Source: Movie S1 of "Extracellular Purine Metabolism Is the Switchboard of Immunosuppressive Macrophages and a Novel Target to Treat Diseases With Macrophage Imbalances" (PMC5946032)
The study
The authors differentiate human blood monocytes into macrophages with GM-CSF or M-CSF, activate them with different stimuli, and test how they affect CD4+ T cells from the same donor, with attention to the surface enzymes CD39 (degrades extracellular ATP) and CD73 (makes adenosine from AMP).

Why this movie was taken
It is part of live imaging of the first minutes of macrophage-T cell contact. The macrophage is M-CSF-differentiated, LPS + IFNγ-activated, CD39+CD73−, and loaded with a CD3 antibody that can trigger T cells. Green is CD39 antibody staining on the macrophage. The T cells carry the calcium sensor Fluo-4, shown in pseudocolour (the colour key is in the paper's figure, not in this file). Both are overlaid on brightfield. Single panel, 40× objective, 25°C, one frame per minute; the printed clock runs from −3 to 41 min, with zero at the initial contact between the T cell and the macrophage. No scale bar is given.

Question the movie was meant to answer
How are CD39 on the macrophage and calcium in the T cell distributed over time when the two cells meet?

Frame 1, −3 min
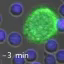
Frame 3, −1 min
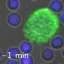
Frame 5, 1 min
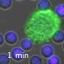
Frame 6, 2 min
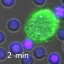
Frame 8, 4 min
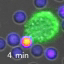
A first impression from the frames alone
The T cell is captured on the CD39-poor side, which later becomes the CD39-richest side. Seen: CD39 is strongest on the rim opposite the responder through about 15-18 min. The sides are near parity at about 22 min, a CD39 band lines the interface at 24-33 min, it weakens at 34-36 min and returns by 41 min. T cells touching the initially rich rim never surge. Inference: synapse-directed flow or retention may reverse a pre-existing surface polarity. The initially CD39-poor side may also be the better triggering surface. Established knowledge: membrane proteins can be redistributed by cortical flow, and bivalent antibodies can patch and cap their targets, so the staining antibody itself could contribute. Folded membrane, overlap with the T cell and focus also remain possible.

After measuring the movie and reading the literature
Macrophage CD39 switches sides toward its T cell
In one of two filmed macrophages, the CD39 stain is at first brightest on the side away from the T cell that later responds and after about 20 minutes becomes brightest where the two cells touch, a change already visible in the paper's own figure, whose text describes only the second half.

The cause of this change cannot be tested with these files. There is no membrane dye, no monovalent label, no unpaired macrophage, and only two macrophages were filmed. What follows is one cell, 1 of 2.

In that cell a T cell settles on the lower-left side and responds. The CD39 stain is at first strongest on the far side, which holds the brightest of eight rim sectors in 21 of the first 23 frames. The contact sector is brightest in none of those and in 18 of the last 22, from 20 min on. The contact-to-far ratio rises from 0.70 to about 1.25; the contact brightens while the far rim dims.

Several measurements limit the claim. The contact side is truly the poorest in only three frames and is middling to second-brightest from 4 min. Another axis, 135 degrees away, flips about as strongly. The contact is no brighter than the middle of the cell. A dip at 34-36 min goes with a brightfield change and is probably focus.

The reversal is not a display artefact: the paper's CD39-only panels of the same cell show a far-side crescent at 0-15 min and a contact band at 30-40 min. Nor did the cell simply rotate; its texture barely turns, while an imposed 8-degree turn is recovered.

Recruitment or retention at the contact is the best guess, at about 55%. Extra or folded membrane is the main rival, because a thin lobe surrounds the T cell at 10-15 min. A crude outline measure does not track the ratio, but cannot exclude this. Whole antibodies might add patching; the second macrophage, labelled alike, shows no band.

Two further ideas fall. Capture on a CD39-poor side does not repeat in the second movie (1.07-1.12). That cells touching the rich rim never surge says little, since only about 26% of touching cells engage and cells elsewhere failed too.

In this one cell the hottest calcium colour is confined almost wholly to 4-7 min, well before the contact becomes the brightest sector, so visible enrichment follows the first calcium fall.

The paper reports late recruitment in about 26% of synapses and prints the early crescent; I found no comment on it. Related proteins on dendritic cells polarise to T-cell contacts. What remains new is a description of the starting pole in one cell, so I score it low.

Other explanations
1) Geometry: a thin, dim lobe around the T cell (Fig. 5C at 10-15 min) becomes edge-on or folded membrane. About 28% as main cause. For: lowest outline solidity at 13-18 min, while the ratio is low; interface signal equals the thick centre. Against: no overall relation with solidity; band still sharp at 40 min. Needs a membrane dye.
2) Antibody patching or capping, alone: about 12%. For: whole CD39 and CD3 antibodies bound on ice, then imaging at 25 C. Against: S2 received the same labels and shows no such band (1 cell). Needs a Fab and unpaired cells.
3) Rotation of the whole cell: under 5%. Tested: mean -0.19 degrees per minute in 31 usable of 36 steps; an added 8-degree turn was recovered as 8. Against my reading: the fitted bright direction does swing from about 25 to 205 degrees, and membrane sliding over a still interior is not excluded.
4) T-cell colour, brightfield or scaling: under 5%, because CD39-only panels agree.
5) The CD39-poor side triggers T cells better: unsupported. One responder for it; S2 does not repeat it; non-responders also touched elsewhere.

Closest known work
PMC5946032 (source, opened): nearest. Same cell, same late enrichment; the early far-side crescent is printed but I found no comment on it.
PMC5404712 (opened): dendritic cells polarise ICAM-1 and MHC II toward T-cell contacts; fixed conjugates, no starting polarity.
PMC6234741 (opened): dendritic-cell common gamma chain enriched about 4-fold at a bilayer contact over 23 min; similar time scale, different protein and system.
PMC9197222 (opened): podocalyxin on antigen-presenting cells localises at the T-cell contact, scored by quadrant; no time course from the far pole in the passages read.
PMC8366227 (opened): review of the dendritic-cell side. PMC5964238 (opened): human macrophage-CD4 synapses; passages read score T-cell markers.
Left as new: only the written description and timing of the early far-side pole in one cell. Searches cover titles and abstracts.

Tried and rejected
A percentile rim map was replaced by sector means with T-cell pixels removed. The dipole fit suggested rotation; texture tracking argued against it. Rotation steps of low correlation were dropped. S2 ratios after contact (1.2-1.4) would suggest interface enrichment there; I set them aside because green minus red is raised by the cyan overlay near the T cell and the CD39-only panels show no band. The touching-cell detector missed cells, so no touch count is claimed. My first report gave window times off by a minute or so and said no other axis reverses; both are corrected here.

